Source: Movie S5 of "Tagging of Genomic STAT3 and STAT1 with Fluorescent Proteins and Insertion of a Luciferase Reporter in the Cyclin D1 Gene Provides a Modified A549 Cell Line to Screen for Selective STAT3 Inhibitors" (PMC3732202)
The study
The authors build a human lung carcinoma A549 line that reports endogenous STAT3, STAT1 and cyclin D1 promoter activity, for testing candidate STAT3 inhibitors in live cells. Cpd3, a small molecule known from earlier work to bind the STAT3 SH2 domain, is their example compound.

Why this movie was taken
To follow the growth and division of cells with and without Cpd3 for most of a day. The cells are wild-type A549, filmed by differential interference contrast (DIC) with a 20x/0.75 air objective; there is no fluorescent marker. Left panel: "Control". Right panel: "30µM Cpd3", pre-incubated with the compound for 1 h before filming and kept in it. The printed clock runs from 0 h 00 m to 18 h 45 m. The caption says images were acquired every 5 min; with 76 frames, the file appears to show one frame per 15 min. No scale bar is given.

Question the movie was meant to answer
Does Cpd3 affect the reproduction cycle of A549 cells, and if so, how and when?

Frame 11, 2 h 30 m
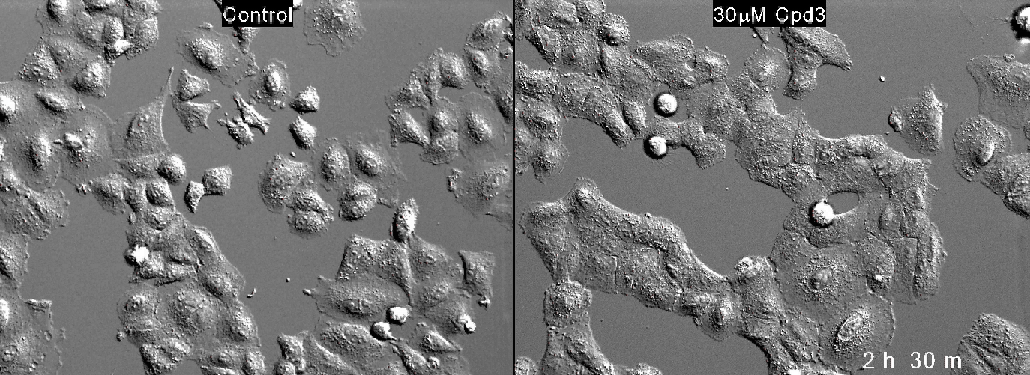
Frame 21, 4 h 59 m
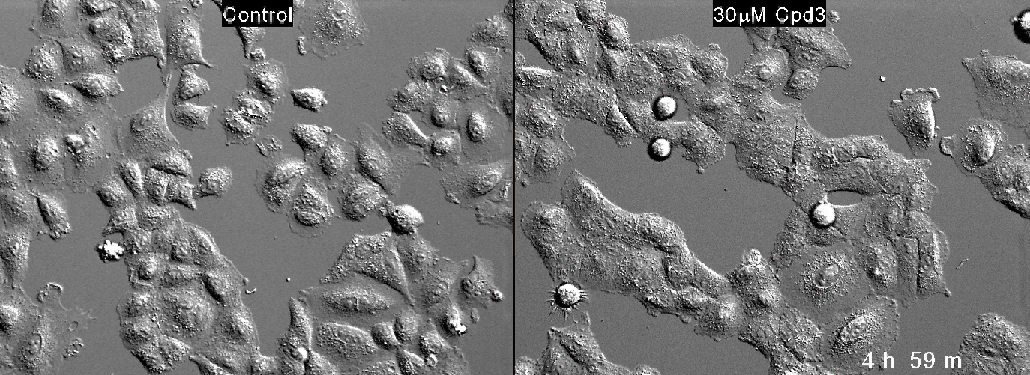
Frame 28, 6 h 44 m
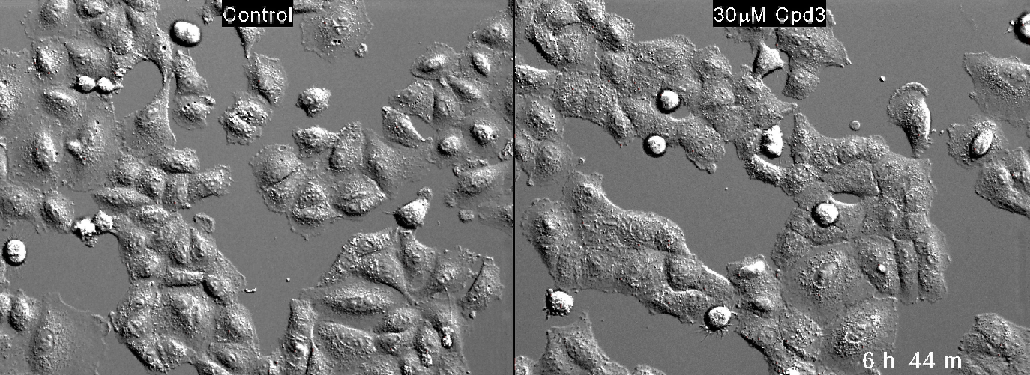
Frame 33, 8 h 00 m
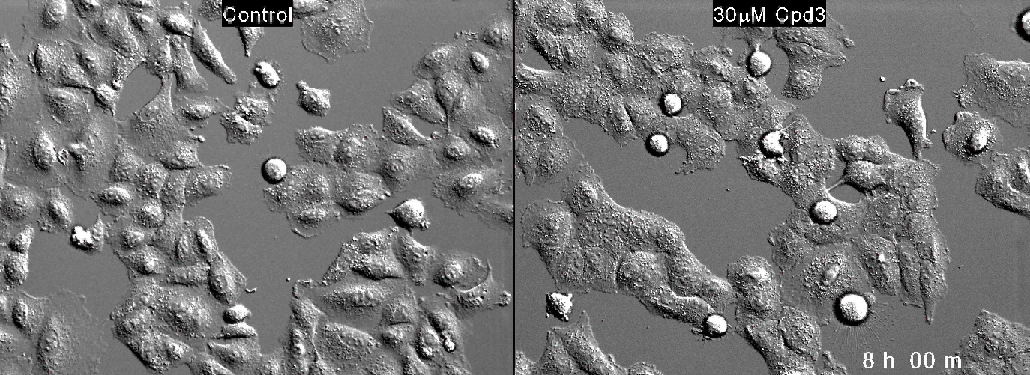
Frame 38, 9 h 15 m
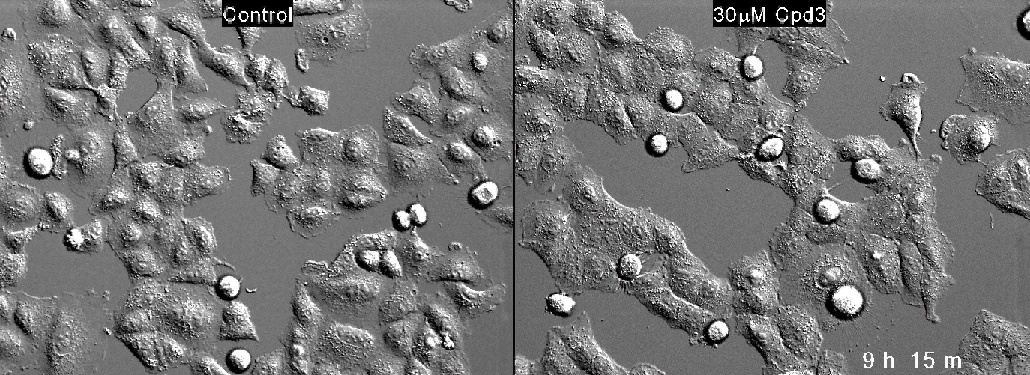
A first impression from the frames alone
Arrested cells survive 10 to 18 h with almost no clear death or slippage. Frames: several spheres keep a compact, coherent outline for 10 to 18 h without fragmenting, and most neither respread nor divide. Knowledge: arrested mitotic cells usually end in death or slippage, after times that vary widely by line and drug. Inference: A549 may combine slow cyclin B1 loss with resistance to death in mitosis. Alternatively, some spheres may already have left mitosis biochemically but failed to respread.

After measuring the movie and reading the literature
Drugged lung cancer cells stay rounded for hours
In one movie, twelve lung cancer cells kept in Cpd3 rounded up as if to divide and none had clearly divided, flattened or fallen apart by the end, 4 to 18 hours later, which is an ordinary length of mitotic arrest for this cell line.

What cannot be tested comes first: the movie has no chromosome, nuclear, cyclin B1 or viability marker and ends at 18 h 45 m. "Arrested in mitosis" and "survive" are inferences from shape.

What is seen is firm. In one Cpd3 field I followed twelve compact spheres and one irregular cell to the last frame. None of the twelve had clearly respread, fragmented or divided, though two are ambiguous at the very end. Seven of twelve stayed round for at least 10 h, including all five named by the first reader: gap at least 18.75 h, upper pair about 17.5-18.3 h, corner about 14 h, top about 12 h. A template search found the same long tracks. Six of six control cells whose rounding I saw cleaved within 15-75 min.

Several observations go the other way. The irregular cell contracts raggedly at frame 22 and ends small and tailed, so one of thirteen may have died or left mitosis abnormally. One cell already round at the start divides at frame 4. Top becomes polygonal before rounding again, corner is ragged for hours and shrinks, low is irregular midway, and possible debris lies near two late cells. In the last half hour low lengthens and big shows a groove, but low had been as elongated before without dividing.

Mitotic arrest remains the best reading, about 75%. The two cells viewed closely as they rounded left retraction fibres, as dividing controls do. But compact outlines do not prove life: a ragged control body stays bright all day.

Survival for this long needs no special explanation. In the nearest paper opened, A549 arrested by a PLK1 inhibitor stay in mitosis 15.3 +/- 4.4 h before death or slippage. Only three of our twelve pass that mean. A549 is also classed as resistant to death in mitosis, and usually slips. The missing fates largely reflect when filming stopped. Death resistance fits known A549 behaviour; slow cyclin B1 loss and exit without respreading are untested.

The source paper already says spherical cells were "frozen" in metaphase in about 20 h experiments and plots blocked cell number at 15 µM. It gave no durations or fates in the passages read. Its other Cpd3 movie lasts 37 min and cannot test this. The cause is open: Cpd3 is a chalcone, and other chalcones inhibit tubulin.

Verdict: a real, long rounding whose essence is in the paper and whose length is ordinary for A549. Only the per-cell minimum durations are new.

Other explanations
1. Most spheres dead or committed to death but keeping their outline: about 8%. For: a ragged bright control body stays bright from frame 1 to 76; the irregular cell; corner shrinks; possible debris near two late cells. Against: bright area mostly stable; spheres move and change shape.

2. Most left mitosis biochemically without respreading: about 7%, and higher for individual old spheres. For: clipped DIC hides nuclei. Against: no nucleus or flattening was seen, but this could not be properly tested.

3. Non-mitotic rounding through toxicity: about 9%. For: ragged corner and irregular cells; 'top' rounds, becomes polygonal, then rounds again. Against: retraction fibres, one-by-one rounding, flat neighbours.

4. Imaging artefact: about 1%. Every frame pair differs and brightness is steady; the control panel divides at the same times.

Drug target, untested: Cpd3 is a chalcone by its chemical name, and other chalcones inhibit tubulin (abstracts). STAT3 has a reported Stathmin/PLK1 role at spindles (abstract).

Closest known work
Nearest: PMC9229367 (opened, passages read): A549 DIC time-lapse for 48 h with the PLK1 inhibitor BI2536; arrest 918 +/- 263 min (n = 38), then death or slippage; untreated mitosis about 30 min. Same line, imaging and length of arrest; different drug, longer film, fates scored.

PMC3732202 (source, passages and Fig. 7 opened): same movie; reports frozen metaphase cells but no fates or durations in what I read.

PMC9520339 (opened, passages read): A549 resistant to death in mitosis, 80-90% slippage, mitochondrial potential kept through arrest, Bcl-xL controlling the outcome. Different drugs.

PMC2653189 (opened, passages read): defines Cpd3 as a STAT3 SH2 ligand that inhibited IL-6-driven STAT3 phosphorylation with IC50 91 µM; apoptosis tested in breast cancer lines.

Search abstracts only, not opened: PMC5424153 (STAT3, Stathmin/PLK1, centrosome clustering); PMC7825173 and PMC8566451 (other chalcones that target tubulin).

Left as new: only the per-cell minimum durations under Cpd3 (12 spheres, one field).

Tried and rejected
Two loose brightness detectors also caught compact interphase cells and were replaced by hand-seeded tracks and a template search. The template was built from Cpd3 spheres, so control mitotic cells may be undercounted; control durations were therefore read by eye as well. Texture correlation as a viability test failed: saturation and no static reference. Aspect ratio as proof of late anaphase was not accepted because 'low' exceeded it at frame 48. Metaphase plates could not be scored: I noted a stripe in upper 1 at frame 22, and clipping hides the rest. 'Gap' and 'right' merge with neighbours at the threshold, so their aspect ratios are not used.

